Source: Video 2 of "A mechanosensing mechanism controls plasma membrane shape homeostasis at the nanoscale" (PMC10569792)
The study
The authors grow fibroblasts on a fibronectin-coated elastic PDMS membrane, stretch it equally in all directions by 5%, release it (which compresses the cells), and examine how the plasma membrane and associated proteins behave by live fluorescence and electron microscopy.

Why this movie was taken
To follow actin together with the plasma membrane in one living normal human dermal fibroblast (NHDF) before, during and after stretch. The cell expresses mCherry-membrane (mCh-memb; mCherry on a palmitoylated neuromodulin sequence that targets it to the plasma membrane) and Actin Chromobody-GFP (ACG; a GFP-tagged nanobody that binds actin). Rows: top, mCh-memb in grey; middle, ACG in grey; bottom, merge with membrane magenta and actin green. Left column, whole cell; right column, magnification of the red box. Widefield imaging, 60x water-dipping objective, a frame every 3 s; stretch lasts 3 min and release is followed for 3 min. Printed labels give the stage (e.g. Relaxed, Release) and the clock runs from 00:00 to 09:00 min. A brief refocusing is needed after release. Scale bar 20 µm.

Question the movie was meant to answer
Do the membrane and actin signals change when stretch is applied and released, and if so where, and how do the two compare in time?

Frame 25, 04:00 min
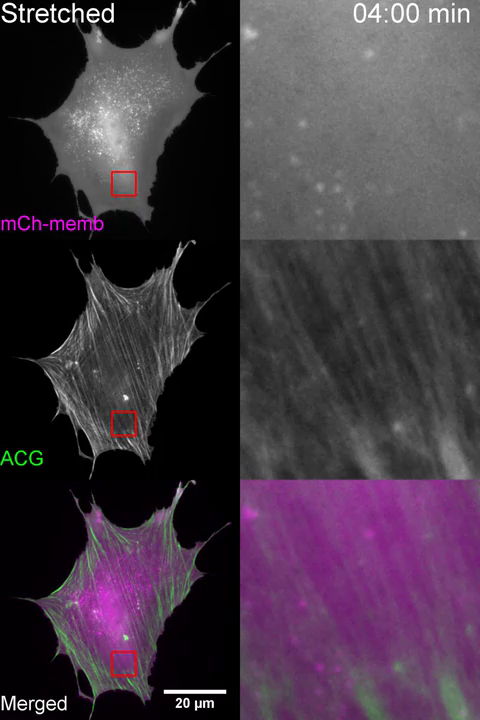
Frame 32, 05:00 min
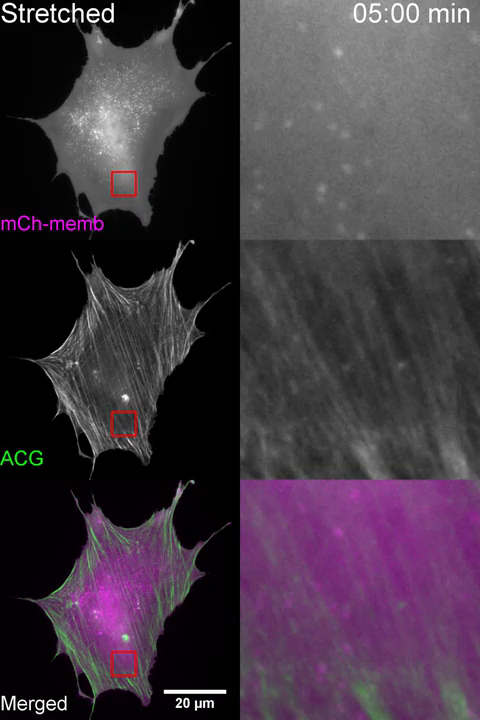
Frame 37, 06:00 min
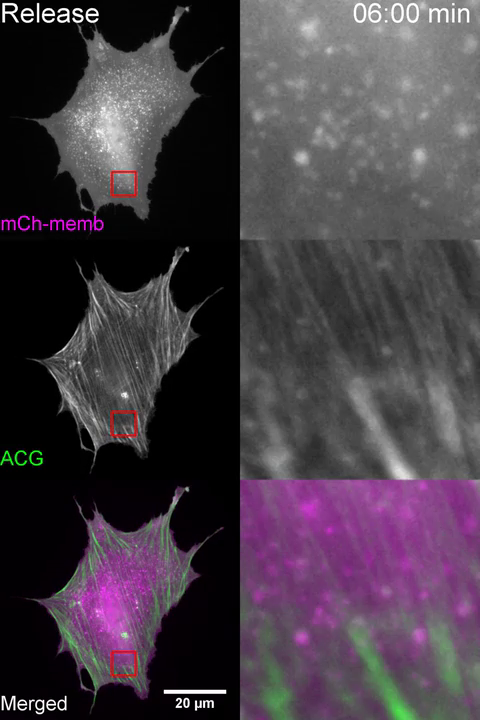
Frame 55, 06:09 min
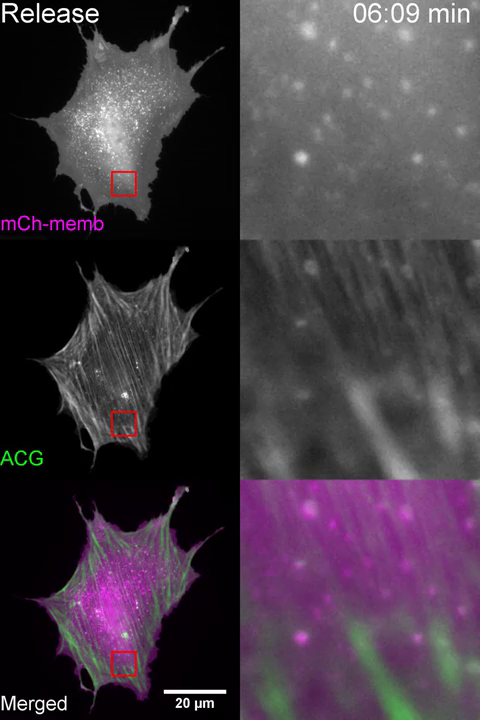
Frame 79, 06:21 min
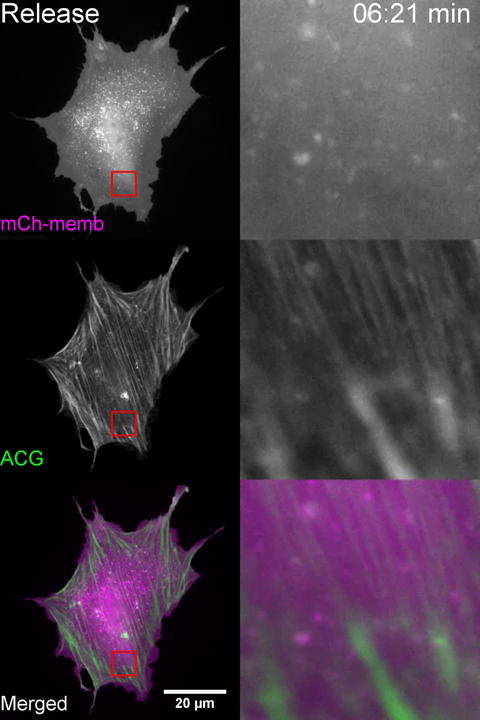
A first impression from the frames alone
Surplus-membrane puncta are present first; actin reaches a subset seconds later and then leaves. Seen: clear mCh-memb puncta rise from about 20 to about 60 between the last stretched frame and 06:00. Actin matches are near chance at 06:00, reach nearly half of the remaining puncta at 06:09-06:12, and are back at chance by 06:18-06:21. The largest punctum toward the cell centre has little actin at 06:00 and a rounded actin spot by 06:06. Inference: membrane bends passively when the substrate recoils, and curvature or local loss of tension then recruits actin. Even at its peak, about half of the clear puncta show no actin, so either recruitment has a size or curvature threshold or many puncta flatten without actin. A focus change around 06:09 weakens the exact delay.

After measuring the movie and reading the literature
Actin joins some release-induced membrane bumps, then fades
When one stretched cell was let go, surplus membrane bunched into dozens of bright dots at once, and actin was clearly brighter at only 9 of 61 of them over the next 3 to 12 seconds before fading within about 45 seconds; the membrane-then-actin order is already reported in the source paper.

What fails comes first. Clear actin is present at 9 of 61 new membrane dots, not nearly half. At those nine, actin peaks after membrane in five, before in three and together in one (p = 0.11), so this movie alone does not establish the delay. Actin is not absent at 06:00, where positive dots already hold 59% of their peak, nor gone by 06:18, where they hold about 70%. The number of positive dots is flat, 8 or 9 of 61, from the first released image to 18 s.

What holds is the outline. On release the surplus membrane appears at once as dots: 18 in the last stretched image, 68 in the first released one, 29 twelve seconds later. Mean actin at 51 new dots exceeds shifted positions from the first image, most significantly at 3 to 6 s, and is indistinguishable from background by 30 to 45 s. Bleed-through is unlikely, since some bright dots carry no actin and at one site actin nearly doubles as membrane halves.

The reader's time course is partly a focus effect. Spot matching collapses to 2% at 06:06, exactly where the actin image is softest, and fibre clutter changes across the frames compared.

The delay rests on the paper, not on this cell: in 20 cells membrane peaks near 6 s and actin near 15 s. Its example panel appears to be this field. The text states the sequence, including the later fall, and admits 5 to 10 s unseen during refocusing. Passive formation and actin-dependent resorption were published earlier. In the ezrin movie the order is clear, later in 13 of 15 positive dots; the IRSp53 movie has only three positive dots.

What remains is the subset. If every dot carried as much actin per membrane as the positives, 13% of dim dots would be detected and 10% were, so dim dots say nothing. Among bright dots 52% would be detected and 19% were, so bright dots differ, though the expectation is inflated by selection and a uniform half-ratio matches the overall count. Brightness does not rank with actin, and actin does not predict lifetime once brightness is corrected. A size threshold is therefore unsupported; curvature and Arp2/3 are untested here. The paper itself plots variable WAVE enrichment across 50 evaginations.

Verdict: a partly correct view of the paper's own result, with timing and fraction overstated. Next: per-dot traces in steady focus with a free-GFP control.

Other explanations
1. Focus change and stress-fibre clutter set the reader's 'nearly half' and chance time points: about 65% as a major part. For: matching falls to 2% at the softest frame and clutter differs between the compared times; number of contrast-positive dots is flat from +0 to +18 s. Against as the whole story: group contrast exceeds shifted sites and clear round spots are visible. 2. Every dot has actin, mostly below detection: about 35%. For: half the positives' ratio reproduces the total count; ezrin-to-membrane ratio is the same in dim, middle and bright thirds (0.41, 0.41, 0.43). Against: bright dots such as (115,15), mCh 43, with no ACG. 3. Some actin-negative dots are moving endomembranes: about 50% for a part. For: 18 dots exist before release, some tracked dots move, the paper avoids endomembrane regions. 4. Small folds flatten before actin arrives: about 30%. For: negatives keep less membrane at 9-15 s (0.32 vs 0.69, p = 0.027). Against: early ACG does not relate to lifetime after brightness correction (partial rho -0.03 to 0.06 at four thresholds). 5. Extra cytosol or bleed-through: about 10%. Against: (128,221) ACG 13 to 24 while mCh 34 to 14; bright dots without ACG. No free-GFP control found in the passages read. 6. Chance overlap with fibres: under 5% for the group effect.

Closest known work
PMC10569792 (source, opened): same sequence in 20 cells; gives no fraction of actin-positive dots; Fig. 5B shows variable WAVE enrichment per evagination. PMC4490354 (opened): reservoirs form passively and almost at once on release, in spaces devoid of actin fibres, and are resorbed by an ATP- and actin-dependent process; no actin-arrival timing in the passages read. PMC8185649 (abstract only): WAVE rings at saddle curvature, recruits IRSp53. PMC5674896 (abstract only): curvature plus phosphoinositides gate actin in endocytosis. PMC4632591 (abstract only): blebs thought to retract after cortex reforms. Left as new: only a low actin-positive fraction in one cell, limited by detection.

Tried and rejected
Size threshold: bright-versus-dim split favours bright dots (30% vs 4%; 19% vs 10%), but ranks are flat and the dim half is at its detection limit. Actin prolongs dots: no relation after brightness correction at four thresholds. Actin lag per dot: p = 0.11. IRSp53 as repeat: 3 of 20 positive. Drift: shifts under about 1.5 px in the first 45 s. Several thresholds and positivity definitions were tried, so p values are exploratory. Not possible here: faster imaging, steady focus, free-GFP control, separation of every endomembrane from folds, and the unseen first 5-10 s.

